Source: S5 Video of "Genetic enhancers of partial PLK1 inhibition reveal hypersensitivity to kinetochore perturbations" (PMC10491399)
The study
The authors use genome-wide CRISPR screens in human cells to look for genes that matter for proliferation when the mitotic kinase PLK1 is partly inhibited, then follow up selected genes, including SKA1 and KIF18A, by imaging mitosis. SKA1 belongs to the SKA complex, known from earlier work to act in attaching kinetochores to the spindle.

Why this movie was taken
It is one of a set of six comparing control, KIF18A and SKA1 siRNA, each with the PLK1 inhibitor BI2536 or with solvent. This one is SKA1 siRNA with DMSO only (no PLK1 inhibitor). Human hTERT RPE-1 cells express H2B-GFP (chromatin, green) and α-Tubulin-mRFP (microtubules, magenta). Single panel, live spinning-disk confocal, 40X oil objective, filmed about 72 h after the first siRNA transfection. One frame every 5.5 min; printed clock from -49.5 to 225.5 min, with zero set at nuclear envelope breakdown of the followed cell. Several cells are in view. No scale bar is given.

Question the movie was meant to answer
How does a cell treated with SKA1 siRNA alone go through mitosis, and with what timing?

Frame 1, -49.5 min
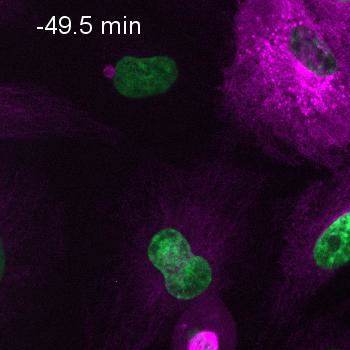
These RPE-1 cells report chromosomes through H2B-GFP and microtubules through α-Tubulin-mRFP. When such a cell enters mitosis, it condenses its chromosomes, breaks down the nuclear envelope and rebuilds its interphase microtubule array into a bipolar spindle. Kinetochores grip microtubule ends mainly through NDC80, and the SKA complex helps them hold on as those ends grow and shrink. The spindle checkpoint delays anaphase while kinetochores remain unattached. In other work, SKA loss weakened these attachments and often prolonged mitosis. With PLK1 left active, this movie asks how far SKA1 siRNA alone disturbs alignment and timing; the frame cannot show how much SKA1 remains.

Most cells in view are in interphase: H2B fills smooth-edged nuclei without separate condensed chromosomes, and tubulin spreads through the cytoplasm with no spindle evident. By the clock, the followed cell is 49.5 min from envelope breakdown, so probably in G2, but nothing here yet identifies it. Tubulin reporter expression differs greatly between neighbours. The central nucleus is two-lobed, possibly from an earlier faulty division, though a naturally lobed nucleus or two touching nuclei would look similar. Below it, a rounded cell is probably already in mitosis: its tubulin is packed into a dense, barrel-like body resembling a spindle, with a little dim H2B protruding from one flank as the end of a metaphase plate would. The edge of the field cuts this cell off, and its H2B reporter is weak.

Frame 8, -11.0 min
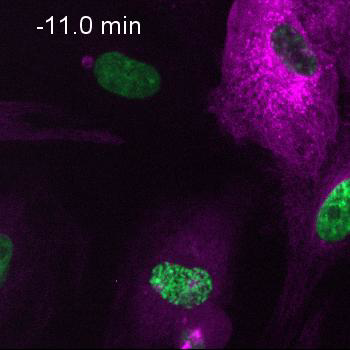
The central cell is now identifiable as the followed cell: it has entered prophase. Its H2B signal coarsens from about -38 to -27 min, then resolves into bright, separate threads by -11 min. Rising cyclin B-CDK1 activity probably drives this, with condensin II compacting chromosomes inside the nucleus. The chromatin still keeps a sharp nuclear outline, so the envelope is probably intact, as the clock implies.

The nucleus turns as one body and its waist shallows to a notch, which favours a single lobed nucleus over two touching nuclei. Around it, the fine radial microtubules give way to a more compact, diffuse tubulin haze, consistent with the interphase array coming down and the cell starting to round. Small tubulin foci at the nucleus might be centrosomes, but I cannot confirm a separated pair.

Condensation proceeds despite SKA1 siRNA, as expected: SKA works on kinetochore-microtubule attachments, which form after envelope breakdown.

The rounded cell below leaves metaphase in this interval. Its barrel of tubulin persists to -22 min; by -16.5 min a narrow tubulin rod runs from beside a dim chromatin cluster out of the field and a cleft indents the cell, as expected of late anaphase or telophase with the central spindle gathering in a furrow. A second SKA1 siRNA-treated cell has therefore probably segregated its chromosomes, though the other half lies outside the field. The other clearly visible nuclei remain in interphase.

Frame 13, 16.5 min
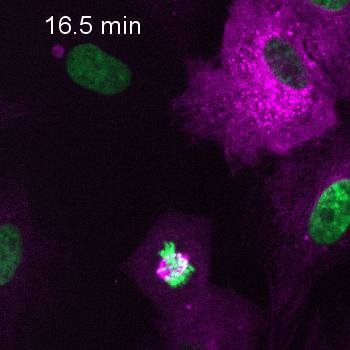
The followed cell has passed through envelope breakdown and is now in prometaphase, with its chromosomes being captured by a bipolar spindle. By -5.5 min two tubulin foci sit on opposite sides of the nucleus, one in its notch, so the centrosomes separated before breakdown. At 0 min the chromosomes lose their smooth shared boundary and spill out around two brightening asters. Microtubules then fill the space between the poles while the cell draws in and the chromosomes collect around the spindle.

By 16.5 min many chromosomes lie across the spindle axis, but the plate is ragged and one cluster still projects beyond the spindle's side. Early congression therefore proceeds despite SKA1 siRNA, probably through NDC80 and motor-driven transport. Some unaligned chromosomes are normal at this age, so no delay is evident yet.

The daughter of the neighbouring division completes mitotic exit: the cell respreads, its tubulin shrinks to a single focus and its dim chromatin softens beside that focus.

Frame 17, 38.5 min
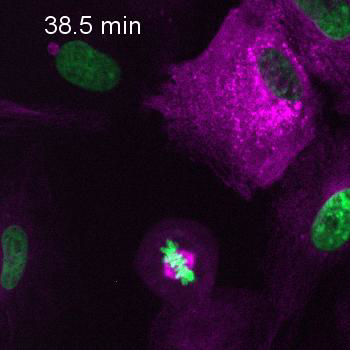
The followed cell has brought its chromosomes into a metaphase plate but has not started anaphase. Between 16.5 and 22 min the scattered chromosomes gather into a band across the spindle, with tubulin at the two poles on either side, and the band narrows by 27.5 min, having lost about a quarter of its thickness since 16.5 min. From there to 38.5 min it barely changes. Its outline stays knobbly and its ends reach beyond the spindle's flanks; the cluster that projected earlier now forms one of these ends.

Most chromosomes can therefore be aligned and kept there despite SKA1 siRNA, and the spindle stays bipolar. Unperturbed RPE-1 cells took about 30 min from rounding to division in one study [PMC4946878], but the control-siRNA, DMSO cell filmed for this paper also still holds its chromosomes together at 44 min after breakdown. No delay is therefore evident yet by this study's own standard. A few immature attachments could be keeping the spindle checkpoint active, though neither attachments nor checkpoint proteins are labelled, and light exposure can itself prolong mitosis [PMC10620154].

The cell also completes rounding, exchanging its angular outline for a circular one, while its visible neighbours remain in interphase.

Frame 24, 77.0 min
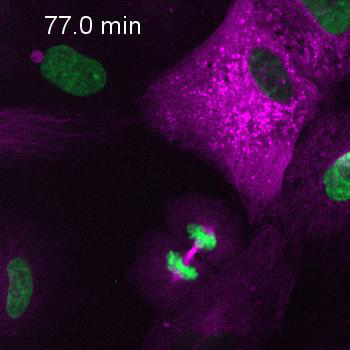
The followed cell has satisfied its spindle checkpoint, separated its sister chromatids and is now in telophase with cytokinesis well advanced. Its plate stays narrow through 55 min; by 60.5 min the H2B mass has broadened along the spindle axis with tubulin in its middle, consistent with sisters just parting. APC/C activation, leading to separase cleavage of cohesin, probably triggers this. Envelope breakdown to anaphase thus takes 55-60.5 min. The paper's control-siRNA, DMSO cell has visibly parted its sisters by 49.5 min, so this cell is later by only about 5-15 min, a modest difference that one cell per condition cannot assign to SKA1. If it is real, slow checkpoint silencing is as plausible as weak grip: in HeLa cells SKA also brings the phosphatase PP1 to kinetochores, and SKA1 depletion delays or arrests cells at metaphase [PMC4821802].

Exit itself is fast. By 66 min two compact chromosome sets stand well apart, the cell is already indented between them, and no laggard or bridge is visible in this optical section, so the remaining attachments can support segregation. The furrow cuts deeply by 71.5 min, gathering central-spindle microtubules into the bright rod that still joins the daughters at 77 min. With PLK1 uninhibited, its known role in activating RhoA through ECT2 should be available for furrowing. Both chromatin sets remain condensed.

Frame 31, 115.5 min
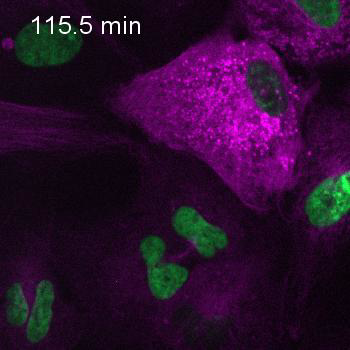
The followed cell has left mitosis, and its two daughters are rebuilding interphase nuclei. Cyclin B loss and phosphatase activity probably drive this by reversing CDK1 phosphorylation, so chromatin loosens and the envelope re-forms. Between 77 and 88 min the compact, knobbly H2B masses become smooth-edged; they then swell and dim towards interphase texture, with later changes slower. The polar tubulin fades, and the daughters flatten until their rounded outlines are hard to see.

Both daughters have misshapen nuclei: one has two lobes joined by a narrow neck, the other is notched. These shapes appear by about 88 min and persist. The envelope may have sealed around a bent or uneven chromosome mass. SKA1 loss need not be responsible: the mother's nucleus was already lobed, and the control-siRNA cell in the companion movie also makes lobed daughter nuclei, one with a pinched-off end. I see no separate micronucleus or chromatin bridge.

The central-spindle rod thins to a faint tubulin strand still running between the daughters, so they probably remain connected at the midbody, with abscission not yet shown. In the respread neighbour below, two dim nuclear lobes are in view beside a tubulin aster from about 82.5 min.

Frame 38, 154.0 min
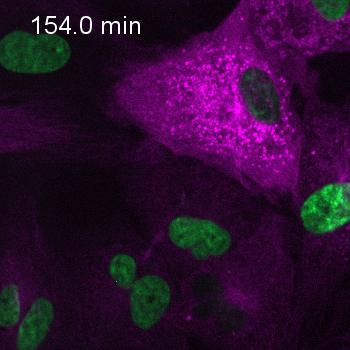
The two daughters continue into early G1: their nuclei fill out while keeping the irregular form set at mitotic exit. Nuclear import and chromatin decondensation probably inflate them. The upper daughter's nucleus smooths into a broader oval by about 143 min, though a shallow notch and small lobe remain at 154 min. In the other daughter the two lobes round up until they barely touch, with at most a thin neck between them. They may be separate nuclei in one cell, which a single optical section cannot settle. The smaller is large for a one-chromosome micronucleus. Dark H2B-poor spots in the larger probably mark nucleoli.

The daughters' nuclei move apart while a midbody-type tubulin bundle persists between them. It is distinct at 121 and 132 min, faint at 126.5 and from about 143 to 148.5 min, and partly back by 154 min. A bundle that fades and returns has more probably tilted or left the optical section than disassembled, so abscission is not shown.

The two dim nuclear lobes of the respread neighbour below stay beside one tubulin aster, within what looks like a single cell.

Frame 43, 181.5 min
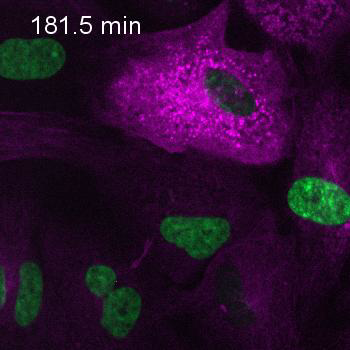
The daughters remain in early G1 and continue to draw apart, while a midbody-type microtubule bundle persists between them. The tubulin rod is distinct from 159.5 min and still visible at 181.5 min. It moves with the daughters but cannot be followed into both cell bodies, so a late bridge and a released midbody remnant both remain possible. An uncut bridge would not be unusual about two hours after anaphase: in HeLa cells the bridge microtubules were cut on average 90 min after furrowing, and the membrane about three hours after that [PMC10908825].

The nuclei are still being remodelled, probably by cytoskeletal forces as the cells spread and crawl. The upper daughter's nucleus broadens into a blunt triangle, while its sister's two lobes stay in narrow contact, the larger one bulging and smoothing unevenly. Neither returns to mitosis or fragments.

The tubulin-rich neighbour retracts its trailing corner, spreads on another side and turns its nucleus, which is ordinary interphase motility.

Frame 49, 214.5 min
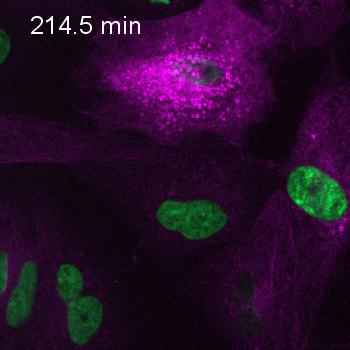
The daughters stay in interphase, probably G1, and the microtubule bridge between them is being lost. The tubulin rod is clear until about 192.5 min, thins to a curved thread by 203.5-209 min, and leaves only a faint short remnant near the upper daughter by 214.5 min as the daughters' nuclei draw further apart. This stepwise thinning suits microtubule disassembly, which severing enzymes such as spastin bring about at the midbody in other work; in HeLa cells this microtubule cut comes well before the membrane cut [PMC10908825], so it would not by itself mean that the daughters have separated. The focal plane may also have moved toward the cell base, because the tubulin-rich neighbour's nucleus appears progressively smaller and fibres sharpen elsewhere, so even the microtubule cut remains unproven.

The nuclei continue to change shape but do not become regular. The upper daughter's triangular nucleus lengthens and regains a waist, while its sister's two lobes travel together as a touching pair, supporting their residence in one cell. Neither daughter shows chromatin fragmentation or death, so this mitosis has given two daughters that remain alive over this period.

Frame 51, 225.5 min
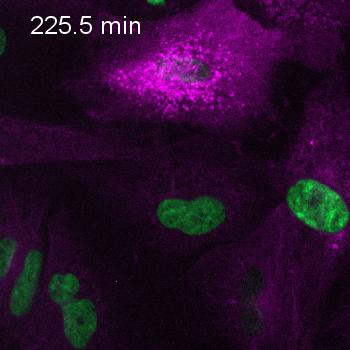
The daughters end the movie in interphase, probably G1, with their microtubule connection almost gone. Only a faint tubulin remnant is left between them; it stays nearly still near the upper daughter, whose nucleus is also almost stationary, while the two-lobed daughter's nucleus moves farther away. This fits bridge microtubules that have been cut and a midbody remaining with the upper cell, but it does not show abscission: a membrane bridge without visible microtubules could persist, and focus is drifting.

Nuclear shape is still changing: the smaller lobe of the touching pair broadens and gains its own notch by 225.5 min, while the sister nucleus keeps its waist. Cytoskeletal forces on a pliable envelope could do this, and neither nucleus fragments. The tubulin-rich neighbour shifts its borders as it migrates; its perinuclear puncta are probably mRFP accumulated in lysosomes rather than microtubules.

Overall, this SKA1 siRNA cell aligned its chromosomes, reached anaphase 55-60.5 min after envelope breakdown and divided without a visible laggard. The paper's control cell parted its sisters by 49.5 min, so any delay here is small, and attributing it to SKA1 requires more cells and a measure of depletion.

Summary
A dividing RPE-1 cell condenses its chromosomes, attaches their kinetochores to a bipolar spindle and delays anaphase until the checkpoint is satisfied. SKA is known to help kinetochores hold dynamic microtubule ends and, in HeLa cells, to bring PP1 to kinetochores for anaphase onset [PMC4821802]. Here, after SKA1 siRNA with PLK1 uninhibited, a cell with a lobed nucleus condensed its chromatin from about -38 min, separated its centrosomes by -5.5 min and broke down its envelope at 0 min. Most chromosomes lay across the spindle by 16.5 min and formed a narrower, knobbly-edged plate by 27.5 min. That plate persisted through 55 min. Sisters were just parting by 60.5 min, stood well apart by 66 min and were divided by a deep furrow at 71.5 min. From 77 to 88 min the chromatin decondensed into smooth-edged but irregular nuclei. The daughters spread and moved apart, joined by a microtubule rod that thinned after about 192.5 min and was almost gone by 225.5 min. Both were alive at the end.

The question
The movie answers this clearly for one cell, but only partly for SKA1 siRNA as a treatment. The cell built a bipolar spindle, aligned its chromosomes by about 22-27.5 min, and entered anaphase 55-60.5 min after envelope breakdown, with no visible laggard or bridge. It completed furrowing by about 71.5-77 min. In the companion movies, the control-siRNA DMSO cell still held its sisters together at 44 min and had parted them by 49.5 min, and the control-siRNA cell with BI2536 had parted them by 44 min. The SKA1 cell is therefore only modestly later, by about 5-15 min against its matched control, having held its plate for about half an hour. By contrast, the SKA1 siRNA cell with BI2536 showed no anaphase up to 885.5 min in the frames sampled. SKA1 siRNA alone thus left this mitosis able to finish, whereas the cell that also received the PLK1 inhibitor stalled. One cell per condition cannot establish the size of either effect, and depletion is not measured here.

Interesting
1. The mother's nucleus was already two-lobed at -49.5 min, and both daughters' nuclei were misshapen from 88 min, one almost split in two. The control-siRNA daughters were lobed too, one with a nearly detached end, so this probably reflects the cell line, imaging or transfection rather than SKA1. The shapes are clear, the cause uncertain. Z-stacks, lamin staining and scoring nuclear shape in untransfected, unfilmed cells would test it.

2. The cell below the followed one was probably also dividing. It held a barrel-like spindle from -49.5 to -22 min, showed a tubulin rod and a cleft by -16.5 min, then respread with two dim nuclear lobes beside one tubulin aster. It had thus been mitotic for at least 27.5 min before anaphase, with its entry unseen. One lobed nucleus or two nuclei remain possible, and its sister lies outside the field. My confidence is moderate; a wider field and earlier filming would decide.

3. The microtubule rod between the daughters was still visible as a thread at 209 min, about 140 min after furrowing, whereas the control's was last distinct near 159.5 min, about 105 min after furrowing. Focus drift and single cells make this only a hint. In HeLa cells the microtubule cut averaged 90 min after furrowing and preceded the membrane cut by about three hours [PMC10908825], so rod loss should not be read as abscission. Imaging a membrane marker with CHMP4B in control and SKA1 siRNA cells would time both cuts.

